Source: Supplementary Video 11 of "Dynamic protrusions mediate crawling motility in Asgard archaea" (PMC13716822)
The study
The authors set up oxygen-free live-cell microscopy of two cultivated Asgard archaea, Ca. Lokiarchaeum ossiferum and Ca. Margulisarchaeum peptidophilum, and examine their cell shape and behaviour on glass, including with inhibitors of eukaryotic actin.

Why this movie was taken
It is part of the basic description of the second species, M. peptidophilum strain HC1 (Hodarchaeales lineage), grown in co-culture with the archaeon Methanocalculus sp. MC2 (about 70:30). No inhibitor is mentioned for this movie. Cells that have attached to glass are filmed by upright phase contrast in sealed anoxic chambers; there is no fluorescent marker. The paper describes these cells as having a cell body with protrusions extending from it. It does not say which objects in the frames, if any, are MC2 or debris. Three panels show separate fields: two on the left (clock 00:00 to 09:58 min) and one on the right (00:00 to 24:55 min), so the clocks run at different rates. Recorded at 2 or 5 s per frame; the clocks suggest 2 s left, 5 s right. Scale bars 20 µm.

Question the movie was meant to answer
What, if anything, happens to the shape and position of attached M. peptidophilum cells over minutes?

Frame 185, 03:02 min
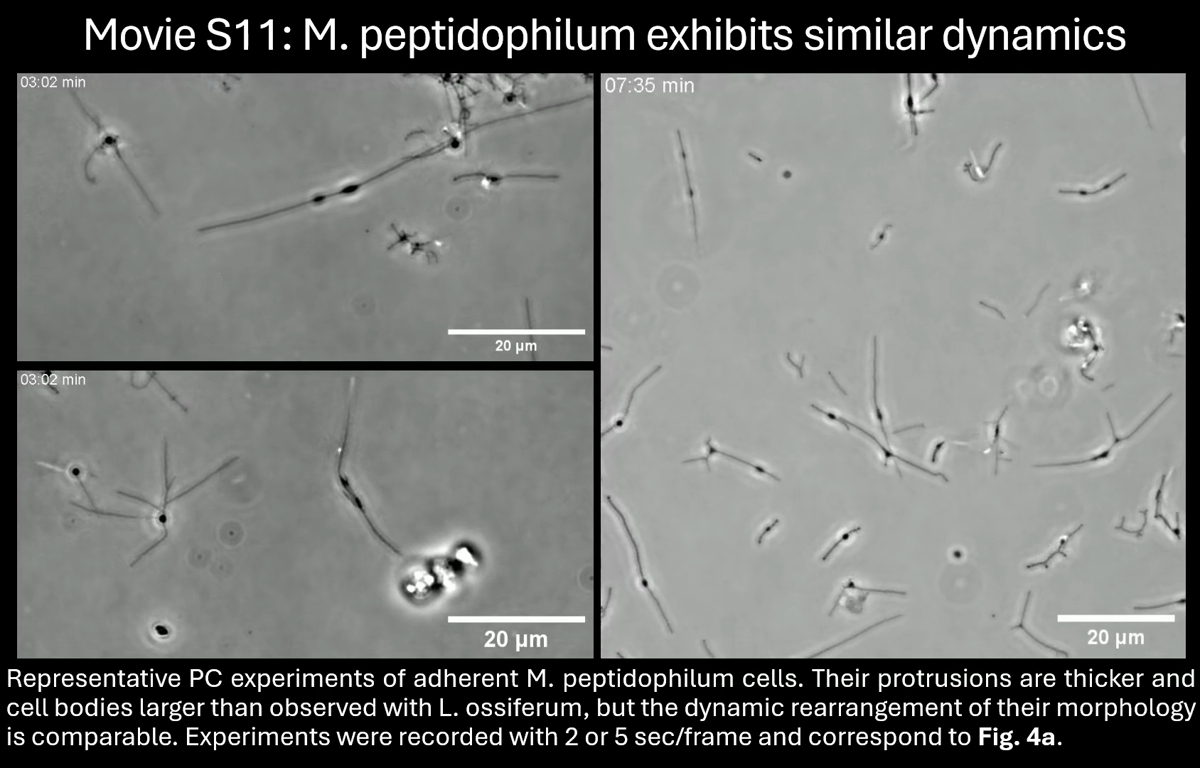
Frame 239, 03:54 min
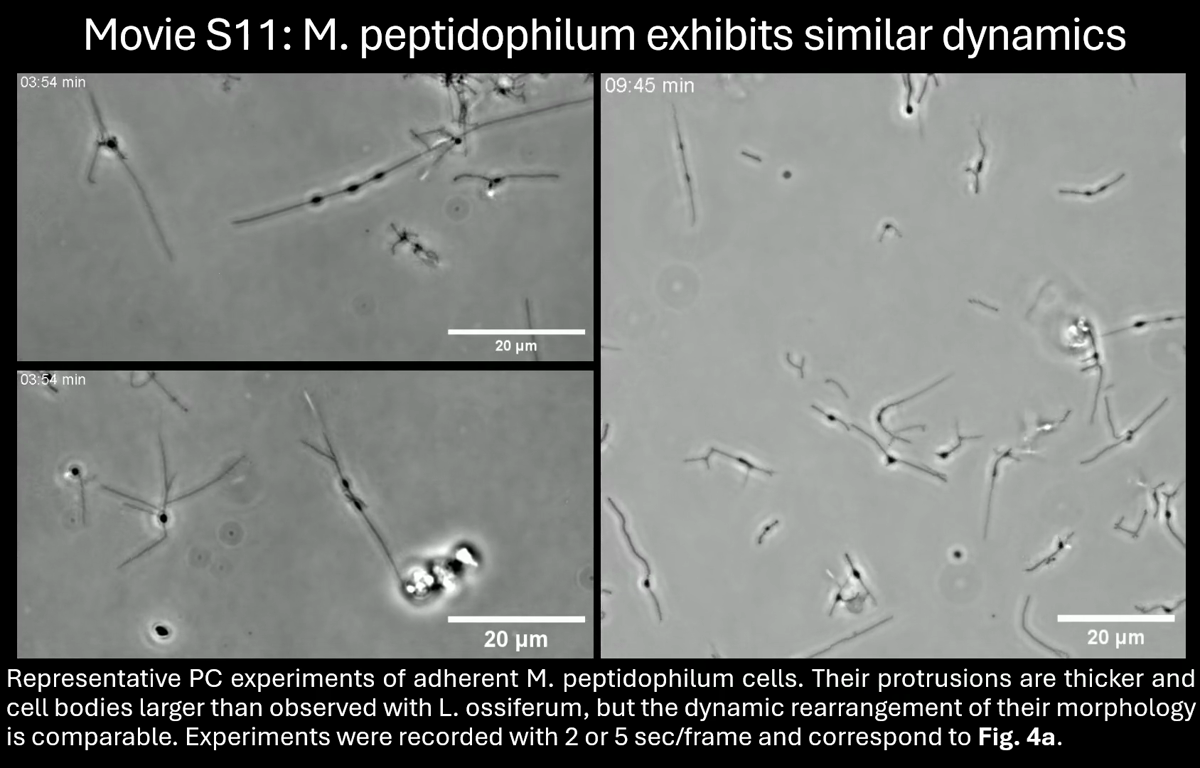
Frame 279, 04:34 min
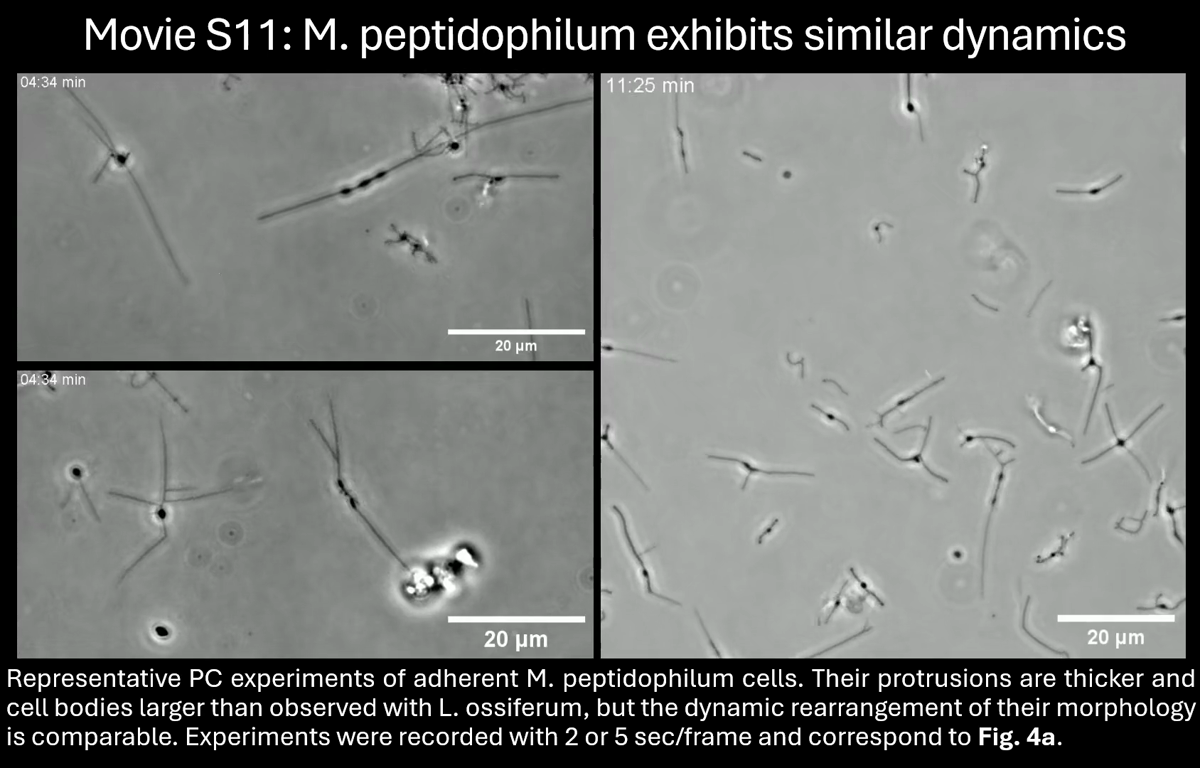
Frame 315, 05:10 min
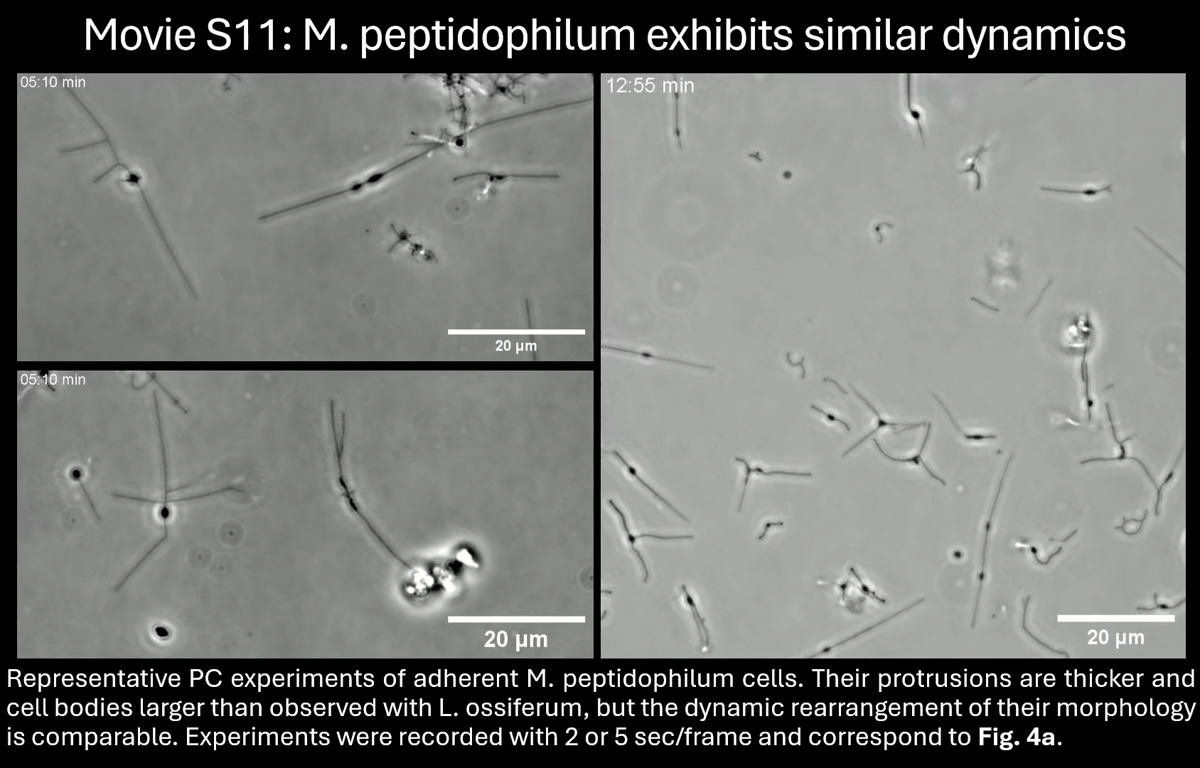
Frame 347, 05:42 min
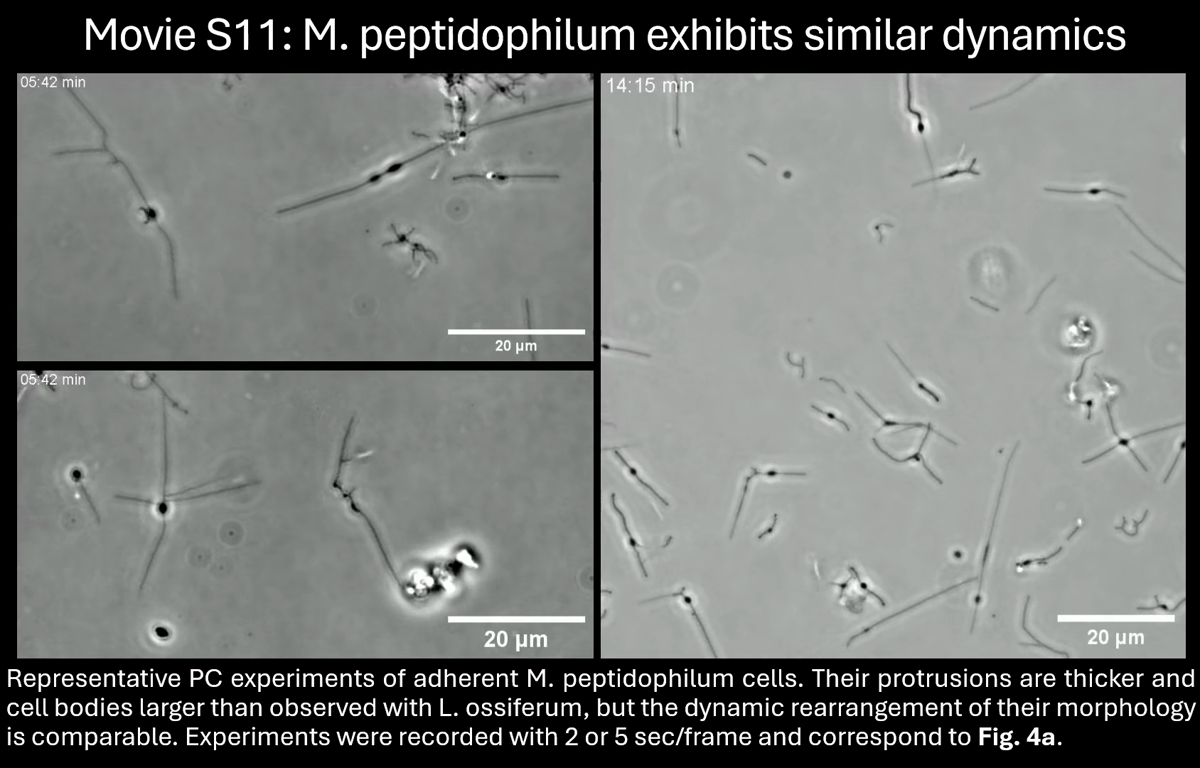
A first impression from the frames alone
A cell holds an aggregate with one arm, draws its body toward it, then folds when the hold is lost. Frames show: the lower arm grows to the edge of the bright aggregate at about 03:00 and its tip stays there until about 06:40. In that time the cell is usually a taut line, apart from a transient kink at 05:42-06:00. The body then moves toward the aggregate and the span shortens. By frame 416 the arm no longer reaches the aggregate and the cell has folded into a fan within seconds. My notes described the folding but not the preceding attachment. Inference: the arm may have carried tension between aggregate and glass, with the fold as recoil after detachment. If so, arms can bind particles and bear load, which would matter for partner or particle contact.

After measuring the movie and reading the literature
Cell arm brushes a clump; no firm hold
In one crawling Asgard archaeon, an arm that seems to hold a bright clump for minutes keeps swinging at its tip and is seen off the clump three times, and when the cell folds its body jumps toward the clump rather than springing back from it.

The claim is that one M. peptidophilum cell holds an aggregate with an arm, pulls, and recoils when the hold fails. It needs three things: a tip that stays put, a body pulled by it, and recoil away from the aggregate. The first and third came out against it and the second is mixed. A fourth, release before fold, cannot be tested: both fall in one 2-s step. There is no force measurement.

The sequence itself is real. The arm reaches the aggregate by about frame 193, the cell is mostly straight, the body approaches, and the cell folds at 411-419, without drift or splice.

The tip does not stay. It is visibly off the aggregate in 9 of 109 decoded frames, in three episodes, none followed at once by a fold. In the other 100 it is at the edge or hidden in the halo, once for about 100 s, so repeated contact is quite possible. The arm also moves more toward the aggregate: steps of 0.05 um at 10.2 um from the lobe and 0.40 um at 5.3 um (frames 239-333). About 11 of 13 arm-windows of a neighbouring cell show the same rise, and one with a still tip shows the test can see a held tip. Halo noise may inflate the innermost values, and swing was smaller in 239-333 than later.

Pulling is doubtful. The body hardly nears the aggregate for most of the contact. Of the 3.0-4.2 um final approach, 0.8-1.0 um happens with the tip visibly off; the rest does not exclude pulling. The rear tip slid forward too.

The fold goes the wrong way. The body jumps 0.62-1.85 um toward the aggregate in one step, in 8 of 8 usable mask settings, against a maximum step of 0.25-0.35 um in the preceding frames. A 0.3 um move away just before it is the only hint of recoil. Rear detachment from glass is my inference, not seen.

The paper describes sudden displacement after detachment and spring-like protrusions in L. ossiferum, and a reviewer describes rear buckling under tension. In video S6 one arm reaches an object and the body moves onto it. Arms collapse without an aggregate in S12 and elsewhere in S11. Fig. 4a could not be opened.

I commit to ordinary crawling with intermittent touching, about 70%. Weak load-bearing contacts remain possible; a continuous 3.5-minute hold is unlikely.

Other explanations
1. Intermittent weak contacts that bear some load, the last at 395-409 (about 20%). For: up to about 100 s without a visible free tip (231-333), lower swing there, steady body at 397-407, simultaneous tip departure. Against: jump direction at release; swing still 1.1 um near the edge. Cannot be excluded at 2 s per frame.
2. Continuous load-bearing hold of about 3.5 min with recoil on release (first reader; about 4%). For: straight cell, fast fold, tip departure at the fold, 0.3 um backward move at 407-409. Against: 3 of 3 visible off-episodes without an immediate fold; body then moves toward the aggregate in 8 of 8 usable masks.
3. Flow or a hit from a floating object (about 5%). For: arms leave focus together. Against: the neighbouring cell and the aggregate show no jump.
4. Splice, drift or focus artefact (about 1%). Against: a check.

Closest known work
Nearest opened: PMC13716822 (source; passages). Same: detachment, forward jump, buckling, spring-like protrusions. Differs: described for L. ossiferum; this M. peptidophilum cell and its aggregate are not discussed in the passages read. Left as new: only one M. peptidophilum example of intermittent arm-aggregate touching, which shows no binding. Not opened, search-result openings only: PMC6689027 (filopodia tips pulled with trapped beads, animal cells, force applied), PMC12077186 (Hodarchaeales morphology), PMC9834061 (L. ossiferum actin and architecture), PMC7015854 and PMC11316595 (MK-D1; the latter says non-motile).

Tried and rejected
Automatic tip detection failed (all NaN). A check had a wrong scale. A check used an aggregate centre about 14 px too low, so arm motion was redone; the long-range distances remain from a check. Two star-cell controls failed (a check empty, a check wrong centre). The right-panel aggregate measure is unusable (bar misread, picks jump); its images show one cell whose body moves away from an aggregate while an arm still reaches it. One of nine body masks failed at frame 411. My first draft gave the free-tip episodes without a denominator; a check supplied it (9 of 109). Only odd file frames are decoded, but 608 file frames cover 300 two-second time points.

